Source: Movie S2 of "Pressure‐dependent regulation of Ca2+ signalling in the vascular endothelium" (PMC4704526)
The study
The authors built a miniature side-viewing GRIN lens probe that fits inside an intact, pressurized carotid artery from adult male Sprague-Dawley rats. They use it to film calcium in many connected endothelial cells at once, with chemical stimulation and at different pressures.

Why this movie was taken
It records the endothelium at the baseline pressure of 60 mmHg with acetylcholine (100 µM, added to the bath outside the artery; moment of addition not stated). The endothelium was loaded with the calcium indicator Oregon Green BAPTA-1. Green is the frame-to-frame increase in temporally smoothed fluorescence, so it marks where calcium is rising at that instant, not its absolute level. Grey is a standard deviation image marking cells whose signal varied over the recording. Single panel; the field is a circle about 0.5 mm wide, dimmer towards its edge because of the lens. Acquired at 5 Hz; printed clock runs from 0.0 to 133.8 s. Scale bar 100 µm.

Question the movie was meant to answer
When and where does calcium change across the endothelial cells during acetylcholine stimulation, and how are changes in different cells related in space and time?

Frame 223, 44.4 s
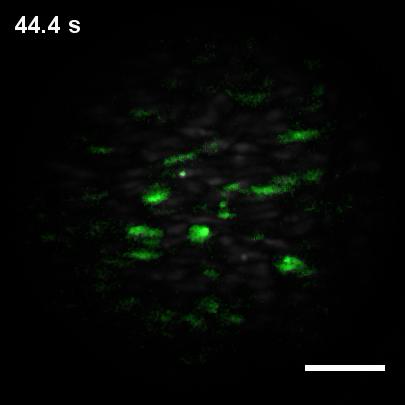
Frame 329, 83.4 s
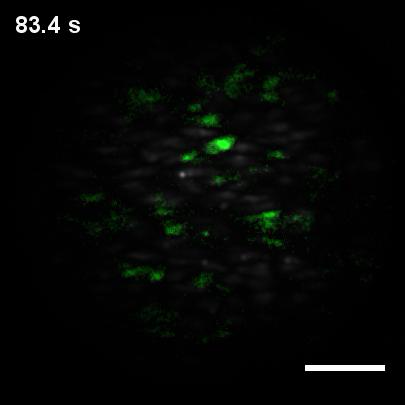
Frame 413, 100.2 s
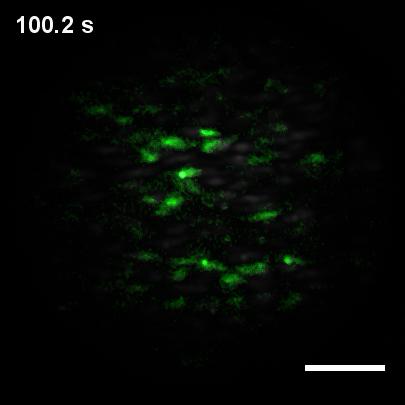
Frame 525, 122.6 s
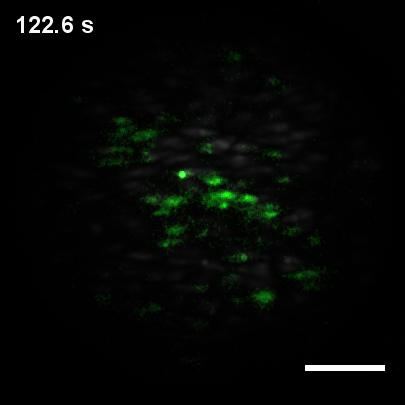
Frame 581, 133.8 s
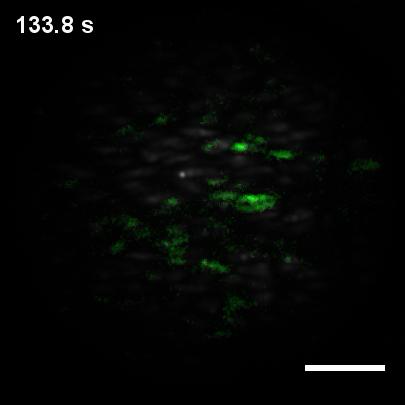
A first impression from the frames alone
Two neighbours stay close to one-to-one in phase for about 40 s, then slip apart as the spot cell speeds up. My kymograph reading of the neighbour's peaks is about 79.4, 84.2, 88.7, 93.8, 98.6, 103.6, 108.3, 113.2, 117.9, 122.9, 127.9 and 132.8 s, a steady period near 4.8-5 s. Spot-cell onsets from the notes and contact sheets are about 79.4, 84, 89.5, 94.2, 99.0, 103.8, 113, 118.0, 122.4, 127 and 131.2 s. The offset stays within about 0.8 s up to 118 s, then grows steadily to about -1.6 s as spot-cell intervals fall to about 4.2-4.6 s. A long plateau followed by drift is what weakly coupled oscillators do when their period difference exceeds what the coupling can hold. Two uncoupled cells with nearly equal periods could look the same. The notes describe reversing leads but not this plateau and escape. Onsets are being compared with peaks, so only the change in offset is meaningful.

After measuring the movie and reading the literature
Neighbouring cells' calcium beats drift with no plateau
Two neighbouring artery-lining cells pulse with calcium at nearly the same rate, but their relative timing shifts through most of the record instead of holding steady and then breaking apart, and one short movie cannot say whether they influence each other weakly.

Two tests that a claim about coupling needs are missing: no movie here blocks communication between cells, and no record is long enough to detect weak coupling. What follows concerns one pair in one movie.

After acetylcholine, endothelial cells release stored calcium in repeated bursts. The first reader picked two neighbours and saw them keep step for about 40 s, then slip apart. The cells are real and resolved, 41-42 um apart, and 12 of 12 bursts match one-to-one. Periods are close, 4.75 and 4.85 s, and the spot cell does speed up late.

The plateau is not there. Onset to onset, the spot cell goes from 0.2 s to 1.3 s behind by the third burst, then gains until it leads by 0.9 s. The offset moves 1.07 s during the supposed plateau, and all six region and threshold choices keep the shape. The reader compared onsets with peaks and missed a burst near 108.4 s.

Shuffling each cell's intervals gives an equally small early range in 36 percent of trials, and 66 of 191 distant period-matched pairs are at least as coherent. Apparent companionship can therefore come from near-equal periods. But this does not prove independence. With realistic jitter my statistic flags only 24-48 percent of simulated pairs, and 24 percent even without coupling. The earlier 98 percent figure applies to tight locking only.

Several results went against independence. Interval lengths of the pair are correlated at -0.70 in the second block (P=0.012) and +0.84 in the first (P=0.038), and the first-block offset is steadier than shuffled (P=0.046). Shared slowing after the drug may explain the first block; the opposite sign afterwards is unexplained. Near pairs are more coherent than far ones (p=0.005), but permuting cell positions gives P=0.061, and at 25-45 um P=0.16. The excess lies mostly in pairs closer than 25 um, which may sample one cell twice. Large total wander is unusual by shuffle (0.986) but not by bootstrap (0.77).

So drift is seen; its cause is untested. The source paper calls the activity asynchronous and plots no such pair in its ten figures. The nearest paper opened, PMC4836367, reports two cells with changing and reversing timing, no general entrainment, and the same open question of coupling or coincidence. What is left here is a 12-beat measurement of a known behaviour. A useful next step is a long recording of many pairs with a selective block of cell-to-cell communication.

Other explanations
1. Coupled plateau then escape. For: equal beat counts, late spot speed-up, low power to reject weak coupling. Against: offset moves 1.07 s in the supposed plateau, and descends from beat 3. About 7 percent.

2. Weak or intermittent coupling, too loose to hold phase. For: interval correlations in both blocks, first-block steadiness P=0.046, near-far difference; 4 of 43 near pairs below shuffle p=0.05 against 0 of 60 far; the 12 pairs within 25 um have median shuffle p=0.14. Against: this pair's shuffle p=0.53; correlation sign flips between blocks; 25-45 um pairs show no clear excess (n=23, p=0.13); pairs share cells and the closest may be one cell sampled twice. About 25 percent.

3. Shared change in the agonist or in other neighbours. For: both cells' intervals lengthen together in the first block. Against: opposite correlation in the second. About 8 percent; untested.

4. Measurement error explains the reader's plateau: one missed beat, and spot onsets compared with neighbour peaks. This explains the description, not the real drift.

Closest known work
PMC4836367 (opened in passages): nearest. Same: GRIN imaging of ACh-evoked oscillations in pressurised arteries; after the first wave oscillations do not entrain or synchronise; Fig 7A-C (legend and text read, image not seen) reports two cells whose order and timing change and reverse; coupling against coincidental independence is posed openly. Gap 27 reduced amplitude but not the number of active cells. Differs: no beat-by-beat phase test in passages read. Left as new: only a 12-beat offset measurement of one pair, which is not a new phenomenon.

PMC9170162 (opened in passages): cross-correlation by distance against random data; network-level coordination, which speaks for communication between cells. No pair phase-slip analysis seen.

PMC4022488 (opened in passages): locking and slipping in coupled hybrid neural circuits with slow period noise. Similar dynamics, different system; its circuits were coupled, so it does not argue for independence here.

PMC12621180 (not opened): endothelial network analysis.

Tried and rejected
Shuffle and bootstrap nulls for range, SD and longest run. The first locking simulation (98 percent detection) was too easy; simulations with observed jitter gave 24-48 percent, and 24 percent without coupling, so the statistic is weak and biased by the late speed-up. Near-far coherence, position permutation over 61 cells (P=0.061 and 0.16), pairwise shuffle. First block: 7 beats, offset -1.18 to +0.20 s, SD below shuffle at P=0.046. Other ROIs and thresholds. S1 unsuitable. P values are not corrected for multiple testing.

